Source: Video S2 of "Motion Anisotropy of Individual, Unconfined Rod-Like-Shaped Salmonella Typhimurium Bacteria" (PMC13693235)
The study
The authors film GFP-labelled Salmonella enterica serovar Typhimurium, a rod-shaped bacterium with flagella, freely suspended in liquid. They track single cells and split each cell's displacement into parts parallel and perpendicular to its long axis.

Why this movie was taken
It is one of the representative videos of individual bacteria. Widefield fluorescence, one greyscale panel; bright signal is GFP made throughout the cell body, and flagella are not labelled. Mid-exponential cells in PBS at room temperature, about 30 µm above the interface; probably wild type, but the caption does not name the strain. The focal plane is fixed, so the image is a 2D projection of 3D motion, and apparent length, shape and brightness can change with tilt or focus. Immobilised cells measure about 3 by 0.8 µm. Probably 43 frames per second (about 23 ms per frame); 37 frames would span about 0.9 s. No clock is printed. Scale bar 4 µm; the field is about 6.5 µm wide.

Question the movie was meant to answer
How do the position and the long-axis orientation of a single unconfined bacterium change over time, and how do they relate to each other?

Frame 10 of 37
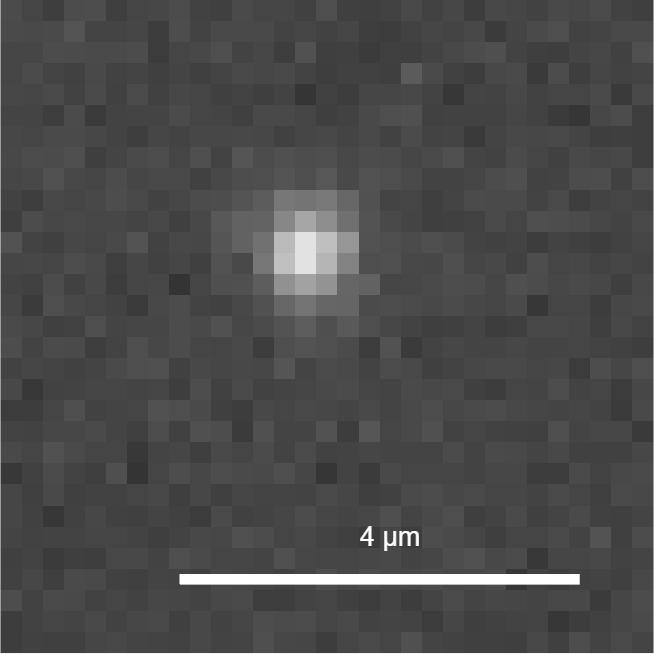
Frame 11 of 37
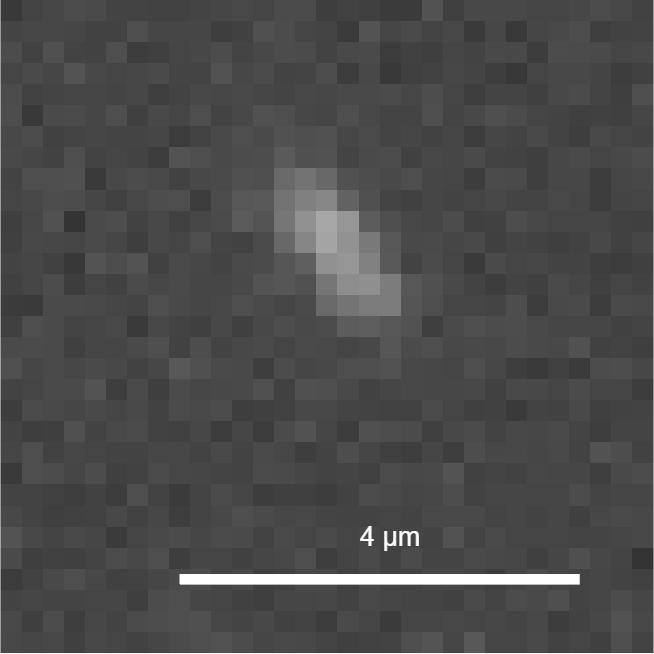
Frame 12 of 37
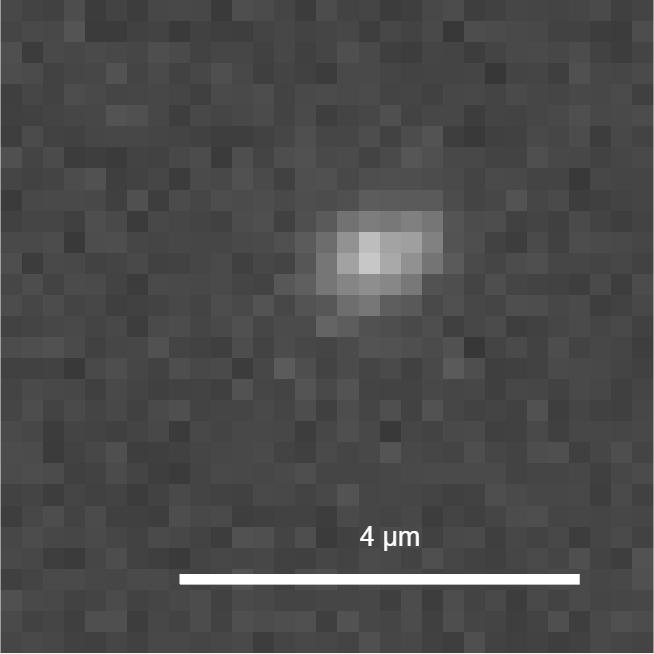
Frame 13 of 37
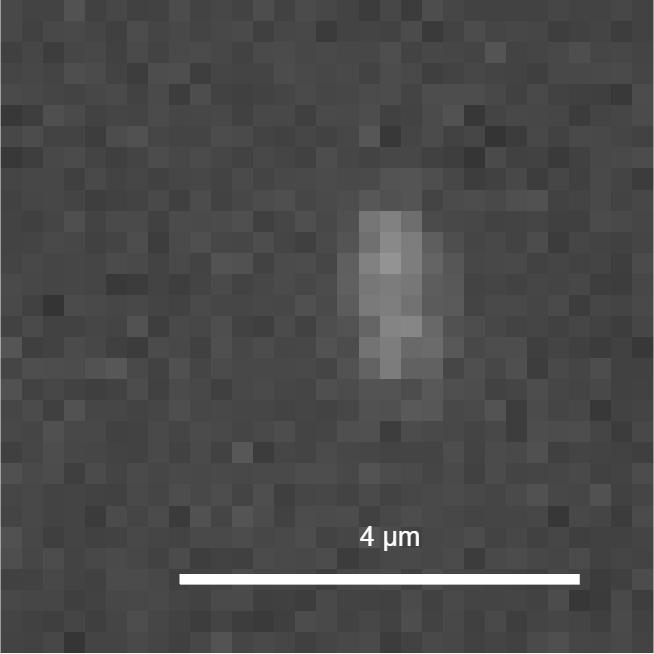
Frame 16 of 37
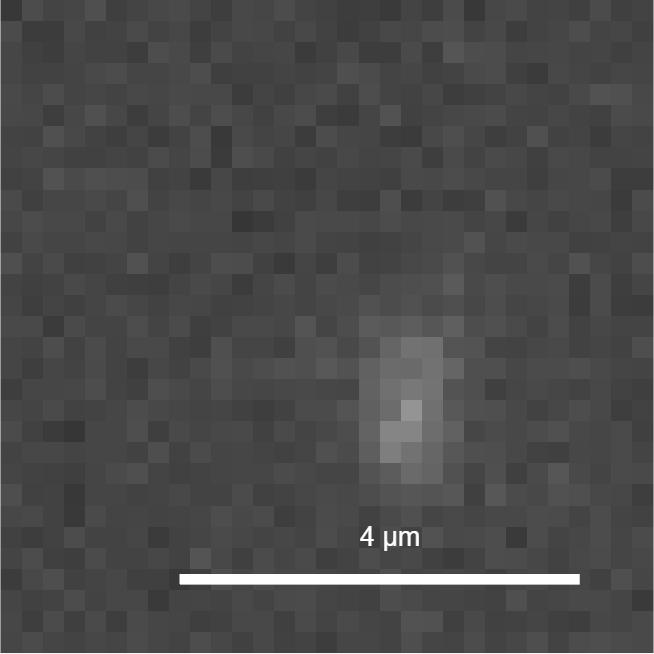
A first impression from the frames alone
Body rocking and path looping run at different rates, which one rigid off-axis bundle should not produce. Seen: the loop takes about 12-13 frames (about 0.3 s), while the body goes from compact to long and back every two to four frames. The apparent axis advance also differs from the loop's roughly 28° per frame. Established: at negligible inertia, a body and bundle with fixed average geometry and constant motor drive follows a helix whose turning rate equals the precession rate of its body. Inference: the notes attribute both motions to an off-axis bundle, but two rates imply a second degree of freedom. The bundle could pivot slowly relative to the body, two bundles could compete, or loosened filaments could add their own torque. Aliasing of the body angle is allowed for, since neither 49° one way nor 131° the other way per frame matches the loop.

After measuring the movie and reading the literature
Bacterium's body may turn faster than its loop
One freely swimming Salmonella cell drew loops lasting about 0.3 seconds while its body appeared to swing round faster than the loop, but the film is too slow and short to show a second regular rhythm or its cause.

A Salmonella cell pushed by a bundle fixed at an angle to its body should trace a helix, with path and body turning at one shared rate. The first reader thought this cell breaks that rule. The decisive test, resolving the body's rhythm, came out against a second regular rate: the compact-long alternation and the 51° per frame axis advance are no stronger than in shuffled frames, and no constant precession rate fits better than shuffled data. What remains is one cell, 17 steps, and a conditional inequality.

The loop is real. From frame 10 the centre goes round with a period of 12.5-13.3 frames and the heading turns about 28° per frame for some two turns, about 3.4 Hz at 43 fps. It is no alias, because a revolution near 40 Hz would demand over 200 µm/s (inference).

The body seems to turn faster. Allowing every tilt and head-tail ambiguity, the smallest 3D rotation has a median of 36° per frame, and 9 of 17 steps exceed 29° after noise; synthetic rods precessing at the loop rate had at most 2 steps above 40°, against 5 here. But this assumes a cell about as short as its longest image. If it is near 3 µm and always steeply tilted, only 1 of 17 steps exceeds the loop rate.

The paper's 250 fps movies offer the test the reader wanted, though none of four measured tracks loops like this. Two of four have path wiggles at 8-10 Hz and body-image power at 24-28 Hz, and three of four pass an uncorrected coherence null near 25-28 Hz; one mainly shares 8-9 Hz. Harmonics could explain the faster peaks. Decimated to 24 ms, these tracks show smaller minimum body rotations (6-22°) than path turns (12-43°), unlike the main cell.

The likeliest cause is an active cell whose body wobbles too fast for 43 fps while mean thrust curves slowly. That cause is inferred; flagella and depth are unseen. A one-rate rigid swimmer is disfavoured, not excluded. A pivoting bundle or two bundles are possible but untested.

The source paper already says the long axis strongly rotates about the centre of motion and plots helical tracks with oscillating opening angles as precession; in what I read it does not compare body and loop rates. Two-period helical swimming is published for two-bundle cocci, wobble for Salmonella, and larger wobble for poorly bundled cells in simulation. At most this is one weakly resolved case of a known kind.

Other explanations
1. Irregular wobble or a loose, partly unbundled cell with no second rate. For: no body periodicity and no one-rate fit beats shuffled data. Against: the path turns about 2 turns in one sense at a near-steady rate. About 20%.

2. One rigid off-axis bundle at one rate, plus tilt, noise and defocus. For: with D=9 (a cell near 3 µm, the paper's mean) only 1 of 17 steps exceeds the loop rate; other5 mainly shares one rate. Against: 83% unexplained at the loop rate, although other rates fail too; synthetic one-rate rods do not reproduce the steps at a matched length. About 15%.

3. Pivoting bundle or two competing bundles giving two regular rates. For: the conditional mismatch. Against: second rhythm not significant; flagella unseen. About 10%.

4. The loop is an alias of a faster revolution (near 40 or 46 Hz). A radius near 0.85 µm would need over 200 µm/s and would smear in the 10 ms exposure. Excluded, under 1%.

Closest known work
Nearest opened, same phenomenon: PMC13693235 (source), which already reports strong long-axis rotation and precession-type helical tracks. What is left: one cell in which the body's minimum rotation exceeds the loop rate, conditional on its length.

PMC7010408 (opened at passages): magnetotactic cocci with two polar bundles follow a double helix, period ratio near 6 in one track. Same: two rates in one free swimmer. Different: both rates lie in the path, resolved at 1640 fps with hydrodynamic modelling.

PMC7940165 (opened at passages): simulated peritrichous cells wobble 21° on average with one or two bundles and 42° in other configurations. Same: large wobble from inclined bundles. Different: simulation; no loop-against-body comparison in the passages read.

PMC6126814 (opened at passages): Salmonella hook-length mutants; wobble as a secondary motion superimposed on body rotation. Different: population averages.

PMC4686982 (abstract only): flagellar precession explained by fluid mechanics; a lead only.

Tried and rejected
Came out against the claim: periodicity of aspect ratio and axis; one-rate 3D fit no better than shuffled at any rate; length scale D=9 leaves 1 of 17 steps; 250 fps tracks decimated to 24 ms show body rotation of 6-22° against path turns of 12-43° (passive cells 6-7°). The last comparison is loose, because those images are upsampled and segmented differently and minimum rotation is a lower bound.
Rejected: path aliasing, by speed and blur.
Not fully excluded: vibration as the source of 24-28 Hz (weak 24.5 Hz peak in one passive cell).
Failed: automatic tracking of the two other 43 fps movies locked onto the printed scale bar or label; those numbers are discarded. By eye si_004 shows frame-to-frame axis flips.
Not run: 3D, labelled flagella, smooth-swimming mutant.

